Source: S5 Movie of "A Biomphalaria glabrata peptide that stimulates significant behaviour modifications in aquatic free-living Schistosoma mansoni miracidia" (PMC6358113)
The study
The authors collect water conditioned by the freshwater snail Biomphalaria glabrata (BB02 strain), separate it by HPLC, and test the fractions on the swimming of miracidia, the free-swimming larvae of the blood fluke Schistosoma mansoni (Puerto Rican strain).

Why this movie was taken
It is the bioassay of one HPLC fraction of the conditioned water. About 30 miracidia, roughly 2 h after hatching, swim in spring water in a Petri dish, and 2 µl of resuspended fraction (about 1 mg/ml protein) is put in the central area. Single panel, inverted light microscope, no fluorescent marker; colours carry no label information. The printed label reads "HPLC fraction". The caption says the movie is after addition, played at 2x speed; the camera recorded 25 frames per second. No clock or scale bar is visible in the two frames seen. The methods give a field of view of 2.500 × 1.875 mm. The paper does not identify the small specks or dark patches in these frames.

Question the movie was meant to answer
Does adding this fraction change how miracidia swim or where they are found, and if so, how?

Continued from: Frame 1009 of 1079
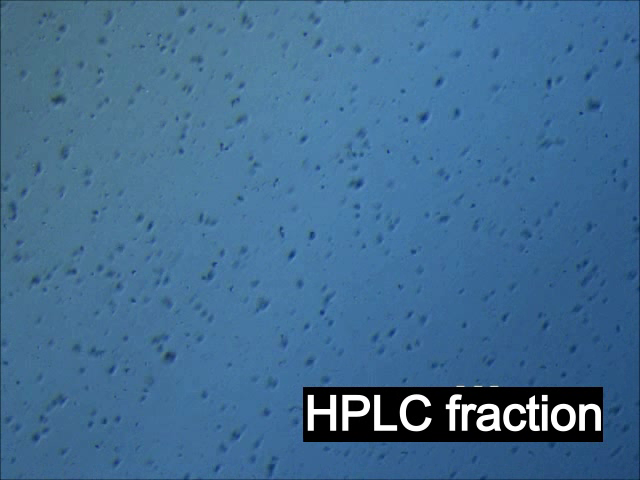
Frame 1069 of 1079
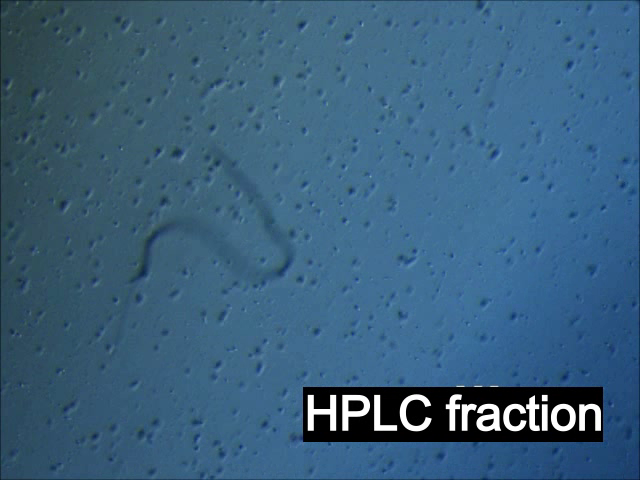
Miracidia are again grouped beside the dark mass: four sharp bodies, three about 100–125 µm long and one shorter, probably contracted or tilted. One of them had been swimming in view as the dish moved in. The mass and faint smear keep their spacing, so this is the treated area's neighbourhood, and my earlier inference that the gathering had ended looks too firm.

The dish is then almost still for about half a second (if playback is 2x), and all four larvae travel on fairly straight paths at about 2–2.4 mm/s. The count falls from four to three to two as they pass out of view or behind the label, so they are cruising through and are not trapped, and they show none of the pivoting seen earlier. The small round body beside the mass keeps its place relative to it, as on earlier visits, so it is probably a bubble and not a curled larva. Beyond the mass one larva, straight or slightly curved, is followed for about a second, then none.

The final looped strand, over 1 mm long, is far too large for a miracidium and is probably a fibre.

More larvae here than in the surrounding water fits turning back near snail cue, but these brief views without a control cannot prove it.

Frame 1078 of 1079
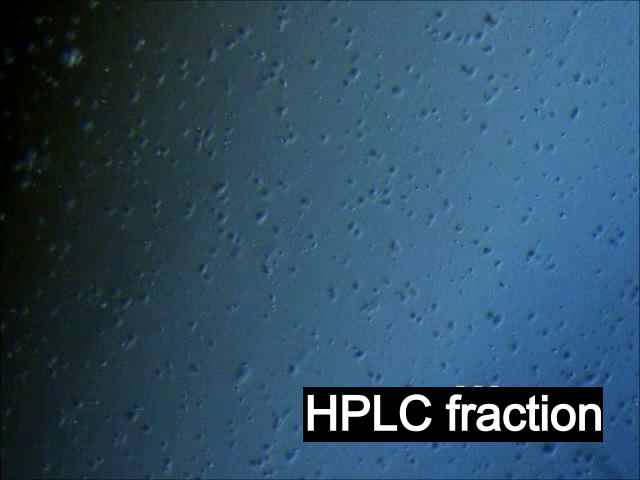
Miracidia are not seen as the movie ends: over roughly 0.7 s (if playback is 2x) the view moves out toward another dark border, probably the water's edge, where specks shine by scattered light, and no smooth larval body appears among them. The looped strand keeps its shape while it is carried out of view with the moving dish, which supports a passive fibre. The faint streak left near the lower right is probably its trailing end.

This adds one more larva-poor sample outside the treated area. Across the movie, larvae rose to eight in that area, many of them pivoting or looping within half a millimetre. Later visits found one or two, then none or one, then four cruising through, and larvae were mostly single or missing elsewhere. That pattern fits larvae turning back when they leave the snail cue, with individuals still coming and going and the gathering fading within the movie. It is not proof: sampling elsewhere was brief, two larvae were present around delivery, and without a matched control the fraction cannot be separated from chance or other local influences.

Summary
Miracidia are cilia-driven larvae that must find a snail before their stores run out. In other work, snail-conditioned water makes them slow, turn more and gather [PMC9589101], and they turn most when leaving a cue region [PMC12704881]. Times and speeds assume 25 frames/s and 2x playback. During delivery (0–3 s, frames 1–43) two larvae cruised through at about 2.2 mm/s and did not stay. The treated area was then empty for about a second, until the first of a series of larvae entered and looped in it. Occupancy rose to about three by 14 s (frame 178) and fluctuated between one and five until 47 s (frame 583). Many larvae stayed within about half a millimetre for 1–5 s, repeatedly reversing heading, while others crossed straight at 1.8–2.5 mm/s. Counts peaked at eight near 51 s (frame 633). The dish then moved. Two to four larvae lay 1–2 mm out, but water farther out, to edges 8–11 mm away, held none or one. Three returns found fewer in the treated area: one or two (frames 871–893), none or one (963–975), then four that cruised on (1017–1025).

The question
This movie answers partly. After the fraction was added, larvae became more numerous in the treated area (frames 43–178), averaged about three (178–583) and peaked at eight of about 30 (583–658). Thirty spread evenly through this pool, about 16–20 mm across, would average about half a larva per field. Swimming also changed for many: straight crossing gave way to tight turning on the spot, strongest at frames 448–583, when half the heading changes per 0.16 s exceeded about 80°. The gathering then weakened. Attraction or retention by the fraction is the best reading, but not proven: the baseline lasts little more than a second and no matched control is shown. In the same study's other movies, filtered *B. glabrata* water raised the mean count from about one to five, whereas almost no larvae gathered in the treated field with *Oncomelania* or *Theba* water. Those pools also started nearly empty and play at 4x, so they are not matched controls.

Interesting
1. Pivoting and straight cruising occurred side by side in the same water. This could mean that larvae pivot only where they sense a falling cue concentration, the boundary response described for this species [PMC12704881]. Confidence: high that both kinds occur, low for the reason. Test: track every larva at full frame rate with a dyed fraction, and compare turn positions with the local gradient.

2. Larvae varied in apparent length, mostly from about 80 to 140 µm, and were often hooked while pivoting. The body wall has circular and longitudinal muscle [PMC11349301], so cue may drive muscle contraction as well as ciliary changes. Confidence: moderate that bending is real; low that cue causes it, since tilt shortens larvae and steering also bends them. Test: score curvature with fraction or buffer, with and without muscle-blocking drugs.

3. The gathering was brief: eight larvae at the peak, but only four, cruising, on the last visit about 31 s later. The cue may thin toward uniformity, and uniform cue does not evoke the response [PMC12704881], or larvae may adapt. Confidence: moderate for the fall, low for its cause. Test: re-apply the fraction after the fall and see whether pivoting returns.

